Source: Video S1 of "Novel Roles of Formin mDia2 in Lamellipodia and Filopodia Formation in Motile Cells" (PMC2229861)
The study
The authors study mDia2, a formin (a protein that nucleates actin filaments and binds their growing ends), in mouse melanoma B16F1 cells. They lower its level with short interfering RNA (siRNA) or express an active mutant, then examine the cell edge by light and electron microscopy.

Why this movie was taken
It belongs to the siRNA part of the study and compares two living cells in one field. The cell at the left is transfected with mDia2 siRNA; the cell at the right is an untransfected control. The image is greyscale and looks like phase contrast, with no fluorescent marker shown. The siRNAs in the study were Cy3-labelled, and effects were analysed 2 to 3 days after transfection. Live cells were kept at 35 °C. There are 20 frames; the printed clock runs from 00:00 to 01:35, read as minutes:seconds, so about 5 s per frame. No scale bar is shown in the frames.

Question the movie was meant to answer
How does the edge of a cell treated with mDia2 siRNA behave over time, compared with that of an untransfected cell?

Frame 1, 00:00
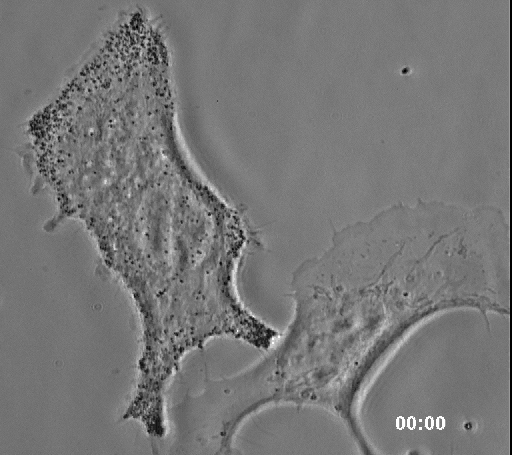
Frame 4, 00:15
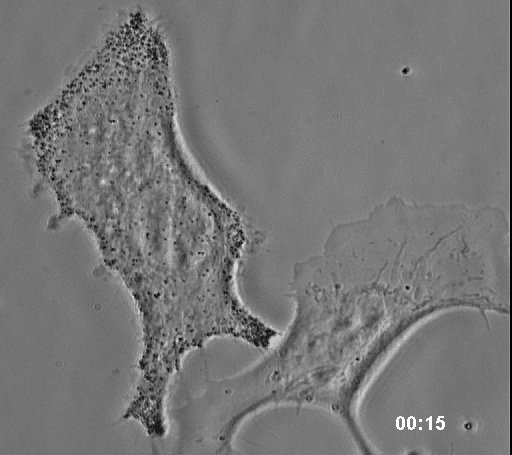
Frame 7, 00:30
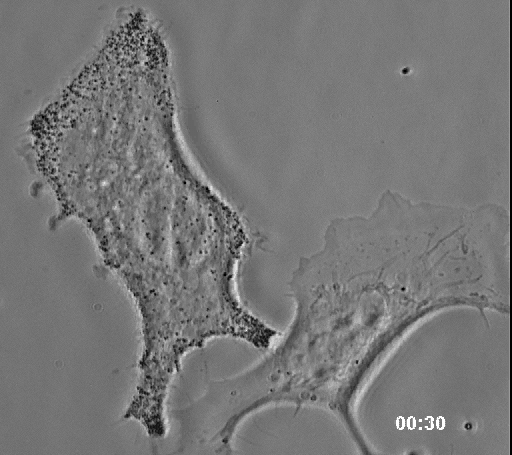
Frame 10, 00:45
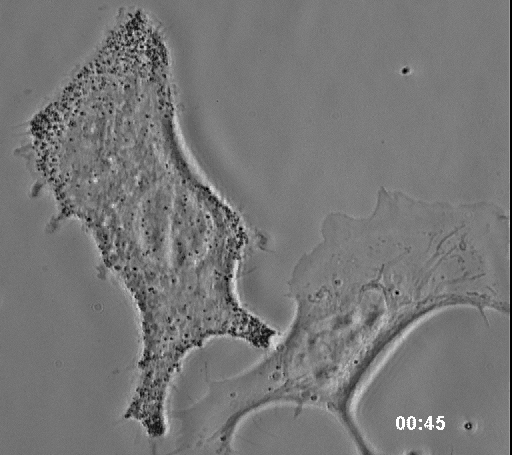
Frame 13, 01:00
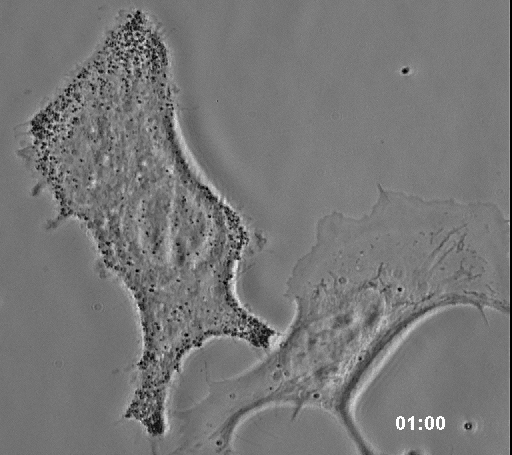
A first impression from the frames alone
The treated cell starts protrusions, but they do not spread sideways along the edge. Seen: tabs, flaps and the tuft broaden, round up, thin and partly regrow, while the main outline between them stays put. In the untransfected cell, neighbouring lobes merge and protrusion passes from the crest to the stretch facing the neighbour. Inference: the missing step may be lateral spread of protrusion, or its stabilisation, rather than its start. A formin that supplies filaments on which Arp2/3 branches form could act at this step. High tension, firm adhesion or cell-to-cell variation could look the same in a single pair of cells.

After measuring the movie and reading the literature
Treated cell keeps small, fixed ruffling tabs
In one cell depleted of the actin-building protein mDia2, small ruffling tabs stay in place on an otherwise nearly motionless edge, much as the paper already reports and pictures; the movies do not show that sideways spreading is the step that fails, and in the one other treated cell a ruffle did extend sideways.

A motile melanoma cell normally pushes out a broad, thin sheet. The first reader proposed that an mDia2-depleted cell can start such protrusions but cannot spread them sideways. The tests that would decide this (many cells matched for start rate and lifetime, rescue, myosin inhibition, labelled Arp2/3) cannot be run on these movies, so the cause is untested.

What is seen is simple. In one treated cell, four of four tracked protrusions (three flank tabs and an opposite tuft) keep their place for 95 s, while four bare segments of edge move by no more than a pixel. The tabs ruffle: one swells, then shrinks to under a quarter of its peak area, and the tuft fades. But one tab doubles in width by the end, another grows a faint skirt, and a flap shifts about 12 px. All were present in frame 1, so starting is not observed.

The one untreated cell advances about 2 um on average. Its left lobe spreads about 4 um sideways and merges with one neighbour, which favours the first reader. The hollow between that lobe and the crest deepens from 6 to 18 px and never fills, so one lobe pair of two merges, and protrusion does not pass from crest to flank.

The inference is not supported. The pair is unmatched: the untreated cell's two concave margins also carry no spreading sheet. In Video S2, the one other treated cell, tabs also stay fixed beside a static edge, yet a ruffle extends along the edge through linking folds, its centre shifting about 20 px. An absolute block is therefore unlikely; a partial reduction remains open.

One idea of mine also failed. I supposed that tabs sit at corners of a taut edge. A curvature test gave p from 0.02 to 0.37 depending on smoothing, so I dropped it. Short persistence is not a full account here either, since the tabs last the whole movie.

The source paper already covers the phenomenon. It describes small, ruffle-like remnants that soon retract, boxes one of these very tabs in Figure 1F-G, and plots rate, persistence and perimeter share with rescue. Figure S1 relates mDia2 level to lamellipodia, with one treated outlier near 45%. Figure 13 proposes mother filaments or anticapping. Sideways spread was not measured in what I read. It is discussed elsewhere as a general step, and later papers question mDia2 at this cell's front.

My reading: the published phenotype with no separate spread step needed, about 70%; a specific lateral-spread defect, about 8%.

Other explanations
1) Specific loss of lateral spread after initiation (first reader). For: 4 of 4 centres move no more than 5 px in 95 s while 1 untreated lobe peak moves 25 px. Against: unmatched single pair; tab 3 doubled in width; in Video S2 a ruffle in a depleted cell extends along the edge from near (103,115) to near (126,95) with linking folds in frames 53-57, its centre going from about 90 to 110 px; only 1 of 2 control lobe pairs merged. About 8%.
2) Geometry, tension or adhesion alone. For: 2 of 2 concave control margins carry no spreading sheet. Against: tab positions are not robustly tied to convex corners; rescue and population data show a knockdown effect. Neither tension nor adhesion was measured. About 8%.
3) Cell variation or a quiet phase. For: one siRNA cell in Fig S1 keeps about 45% lamellipodia and one control has about 14%. Against: Video S2 (4 min) and population data agree. About 6%.
4) Reduced initiation. For: no new tab in 95 s; the authors propose mother-filament nucleation. Against: too short to count starts, low flaps are missed. About 7%.
5) Imaging artefact. Against: stable debris, tabs visible directly. Below 1%.

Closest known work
Nearest: PMC2229861 (source, opened): same cells and tabs; small transient ruffle-like remnants and the mother-filament/anticapping model. Left as new: only that 4 tracked protrusions in one cell stay fixed along the edge for 95 s, a descriptive detail.
PMC5364437 (opened): FMNL2/3 loss in B16-F1 lowers protrusion rate with persistence unchanged; says mDia2 at lamellipodium tips was 'exception rather than rule'. Different formins; no lateral-spread measure in the passages read.
PMC13632457 (opened): says endogenous mDia2 is largely absent from defined actin structures in interphase B16-F1, which weakens a direct edge role.
PMC3914813 (opened): model in which a rise in filament density can 'infect' neighbouring edge; cites lateral waves. The spreading idea is thus general; its assumptions exclude formins.
PMC8185649 (opened): WAVE complex and laterally expanding, self-straightening lamellipodia. Same step, different protein and cells.
Work on mDia1 with Arp2/3 in starting lamellipodia, known to me, was not returned by the search; only a lead.

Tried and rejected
My own claim that tabs sit at corners of a taut edge: tested by curvature with circular shifts, p from 0.02 to 0.37 depending on smoothing and mask, so dropped (the mask edge lies 10-24 px from flank-tab centres, a weak test). First trace of the untreated edge jumped to internal features and was discarded; the constrained trace was checked by overlay and cuts off the thin crest spike. Velocity-pattern cross-correlation gave only weak peaks (r up to 0.30) and was not used. The dark-pixel count on the right flank was swamped by halo shade (quiet zone 188-353 px), so it is not read as activity; the tuft area from the same count is therefore approximate, though its fading is visible directly. First high-gain control view was saturated, replaced in a check. Rising ruffle amounts in Video S2 after frame 60 were not interpreted: granules and ruffles are hard to separate.

